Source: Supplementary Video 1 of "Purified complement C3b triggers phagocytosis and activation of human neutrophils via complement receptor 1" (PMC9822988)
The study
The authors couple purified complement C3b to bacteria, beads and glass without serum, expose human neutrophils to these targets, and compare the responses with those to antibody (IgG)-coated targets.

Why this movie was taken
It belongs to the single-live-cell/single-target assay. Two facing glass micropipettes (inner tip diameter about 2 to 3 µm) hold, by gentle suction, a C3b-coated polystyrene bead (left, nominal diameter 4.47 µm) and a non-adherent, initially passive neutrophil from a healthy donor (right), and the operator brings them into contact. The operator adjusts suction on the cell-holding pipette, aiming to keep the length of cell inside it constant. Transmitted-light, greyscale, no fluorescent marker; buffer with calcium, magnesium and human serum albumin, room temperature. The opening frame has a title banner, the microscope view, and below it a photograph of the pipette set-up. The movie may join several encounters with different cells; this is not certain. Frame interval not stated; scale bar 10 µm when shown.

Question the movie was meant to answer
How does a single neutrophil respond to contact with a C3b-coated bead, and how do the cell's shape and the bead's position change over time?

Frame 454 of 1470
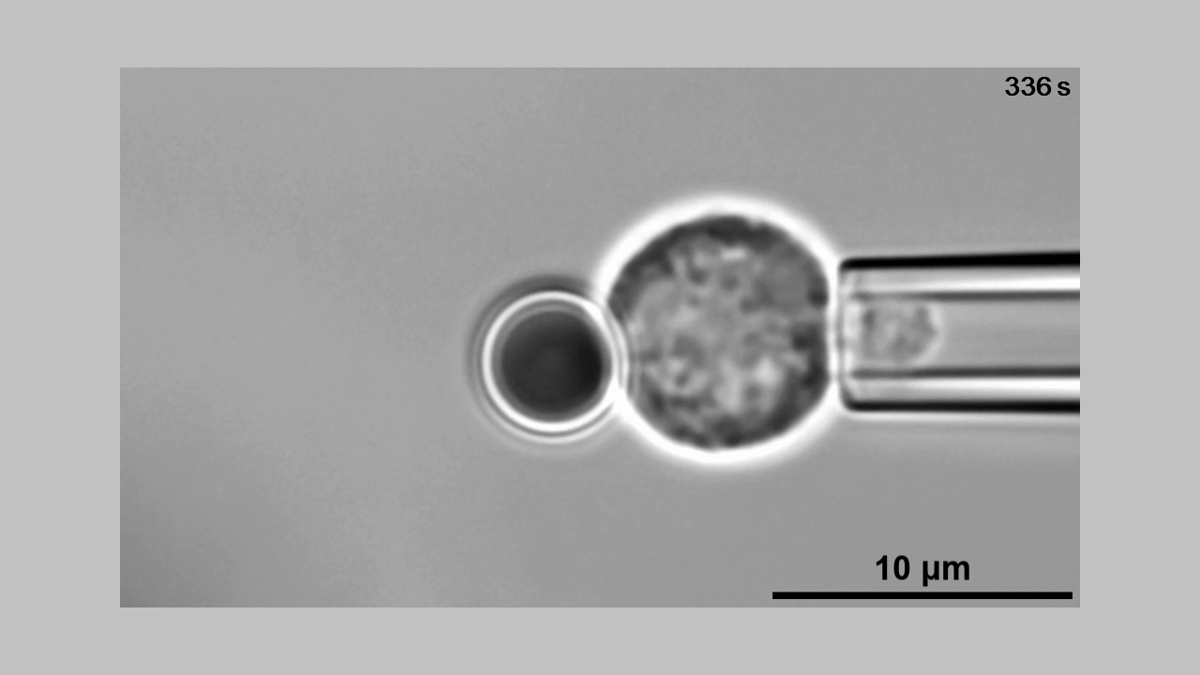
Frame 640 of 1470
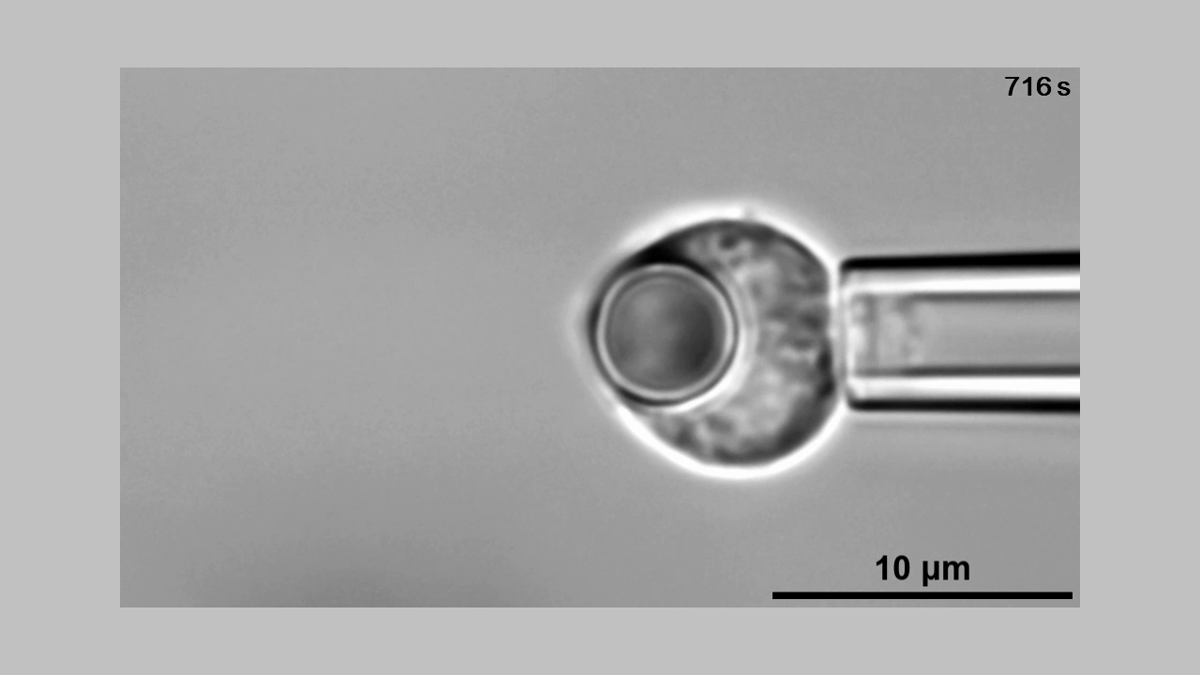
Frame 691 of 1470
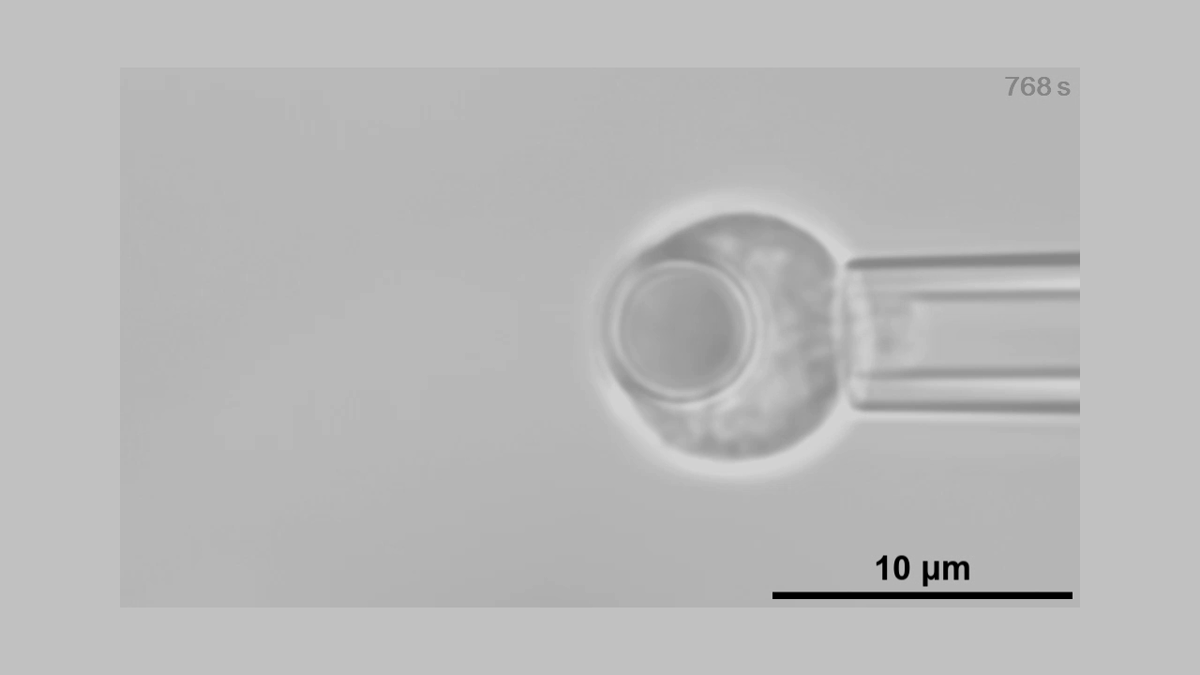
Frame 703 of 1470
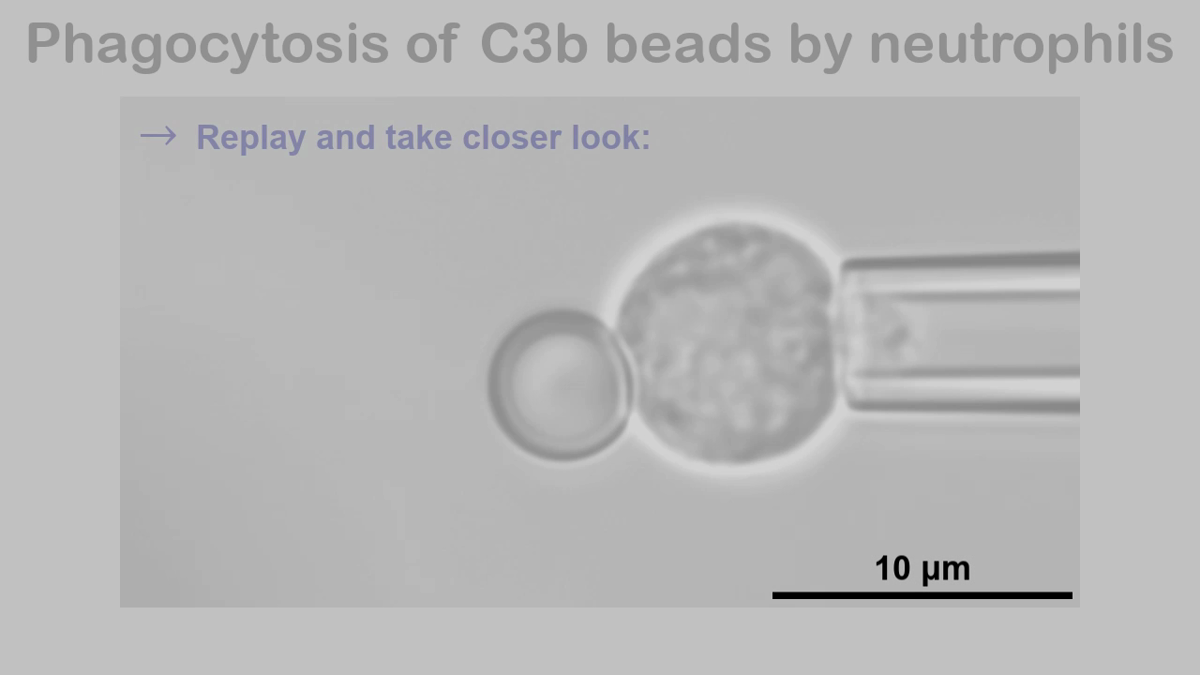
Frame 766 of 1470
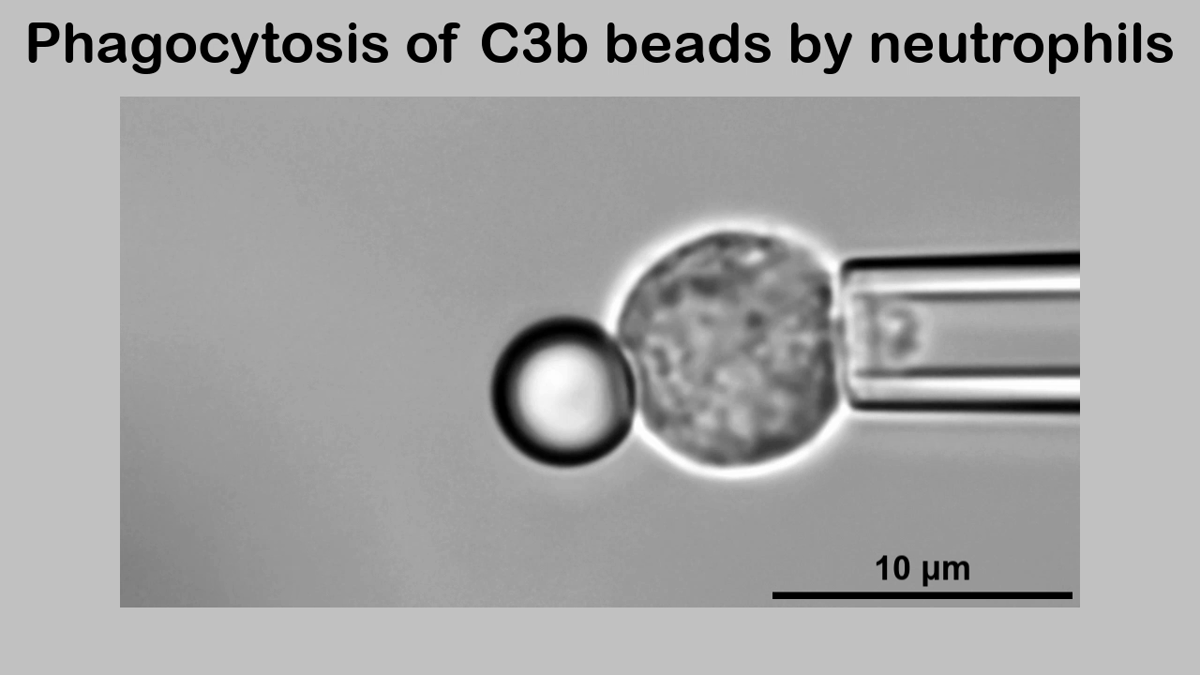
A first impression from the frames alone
Long quiet tethering (over 400 s after contact), then an abrupt switch to cup growth. Seen: the bead is held without its pipette by 56 s, the cell is still round with no visible lip at 336, 354 and 432 s, and enclosure looks nearly complete by 524 to 550 s. The lag is several times longer than the engulfment. Established: C3b binds CR1, which is often described as a tethering receptor. Inference: the delay and fast execution resemble a threshold process, such as slow receptor recruitment to the contact, late priming of the cell, or a rare chance trigger. The lag may also reflect a small initial contact or sparse C3b on that patch. The skipped clock interval (62 to 330 s) leaves part of the lag unseen, though uptake clearly did not occur in it.

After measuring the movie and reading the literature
White blood cell waits minutes before engulfing bead
In the one encounter filmed from first touch (1 of 1), a human neutrophil held a C3b-coated bead for about seven minutes without a visible cup, then wrapped it in about 60-90 seconds; what ended the wait is untested.

What cannot be answered comes first: these files hold one encounter filmed from contact, with no receptor or calcium signal and no blocking or density test. The timing below is seen in 1 of 1 encounter; its cause is untested.

A neutrophil that meets an opsonised particle must hold it and then start to eat it. Here the bead touches the cell between 38 and 44 s, and by 56 s the cell alone holds it. No cup is seen until 462-474 s. A broken-line fit puts the start of inward motion at 458 s (bootstrap 450-462 s, optimistic). The far side looks covered at about 530-550 s. The wait is about seven minutes, the enclosure 60-90 s.

Some measurements soften this. While it waits the bead wanders by up to 1.1 um, and it creeps inward about 0.3 um in the 40 s before onset, so the switch is not a sharp step. The halo measure reached 280 degrees before any cup and follows focus, so it is not independent support. The clock skips 62-330 s; replay frames recover roughly its last 20-30 s and show the same tethered bead without a pipette. Earlier re-contact is unlikely but not excluded.

The best reading is that initiation, not cup growth, was rate-limiting in this one cell (about 0.7). The execution was ordinary: about 24-26 nm/s by my image-x measure, against a paper mean of about 27 nm/s and engulfment of 1-2 min. The paper's spreading assay also concludes that C3b lowers the likelihood of starting. Receptor accumulation, chance, bead rotation and recovery from handling all remain possible.

The paper plots a plateau but, in what I read, does not report the wait. Video 2 includes this same cell, starting at 384 s of its clock, and its relative zero lies about 240 s after contact. Overlap of the traces at about 200 s suggests alignment at pull-in (inferred). Engulfment is timed from first deformation. In Video 2, 3 of 3 C3b cells (2 independent of this one) and 3 of 3 IgG cells start tethered without a cup, but contact is not shown. Neither the length of the wait nor C3b specificity can be tested.

The kind of behaviour is known: in macrophages, wider Fc-ligand spacing lengthened contact-to-initiation by about 300 s and left completion unchanged. What is left as new is one human neutrophil on purified C3b, timed from contact. Contact-to-cup times from the authors' 51 C3b and 53 IgG recordings would show whether it is typical.

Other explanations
1. Contact reset during the cut. For: about 240 s unseen, and the focus and position jump at 330-336 s. Against: the bead is in nearly the same place at 62 and 330 s, and the recovered replay frames show no pipette. Similar position does not exclude it. Even if true, about 130-150 s of cup-free tethering was filmed. About 0.1.
2. Bead rotation or wobble until a larger or better-coated contact forms. For: the bead wanders about 1 um and creeps inward before onset. Against: coating and contact area are unseen, so nothing links wobble to onset. About 0.3; a version of the best explanation, not exclusive.
3. Cell-side priming or recovery from handling and suction. For: the authors concede that manipulation may matter. Against: no direct evidence. About 0.2, not exclusive.
4. A cup starting out of focus or behind the bead, so onset is called late. For: focus varies and creep precedes the lip. Against: lip, bead motion and the authors' caption agree within about 15 s. About 0.1 for an error above 60 s.
5. A C3b-specific delay (CR1 as a tether). Untested: 3 of 3 IgG beads in Video 2 also start from a tethered, cup-free state, and contact times are missing for both.

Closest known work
Nearest: PMC8175083 (passages opened): macrophages, DNA-origami Fc-receptor ligands. Same: a long contact-to-initiation delay and an unchanged initiation-to-completion time. Differs: macrophage, synthetic Fc receptor, many beads. Left as new: one human neutrophil on purified C3b, timed from contact; no new principle.
PMC9822988 (source, opened): same assay and same cell; gives engulfment time and pull-in speed, and initiation likelihood on glass, but I found no lag after contact.
PMC4466529 (passages opened): same single-neutrophil method; engulfment time also counted from the first sign of response; no tethering lag in the passages read.
PMC9455874 (passages opened): spreading model; no lag found.
PMC7948798 (passages opened): macrophages with C3b/iC3b red cells; sporadic complement uptake against efficient Fc uptake.
PMC3551912 (passages opened): times to chemotactic response, not tether-to-cup lag.

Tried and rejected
Treating frames 703-1411 as a second encounter: rejected, half-speed replay with caption freezes. Using the Fig. 3E plateau as the lag: rejected, relative zero is about 240 s after contact for this cell. Halo coverage as a cup measure: rejected as independent evidence, because it reached 280 deg before any cup and follows focus; its tracker fails after about 536 s. Lags of the other cells: not measurable, contact not shown. First clock crop missed the text, redone. A check stopped at its plotting line after printing all numbers used here. My first report said the Hough track is biased in y in bright-core frames; the two trackers agree there within about 3 px, so this is withdrawn. Searches found no paper on tether-to-cup lag with pure C3b; they cover titles and abstracts of open papers only.

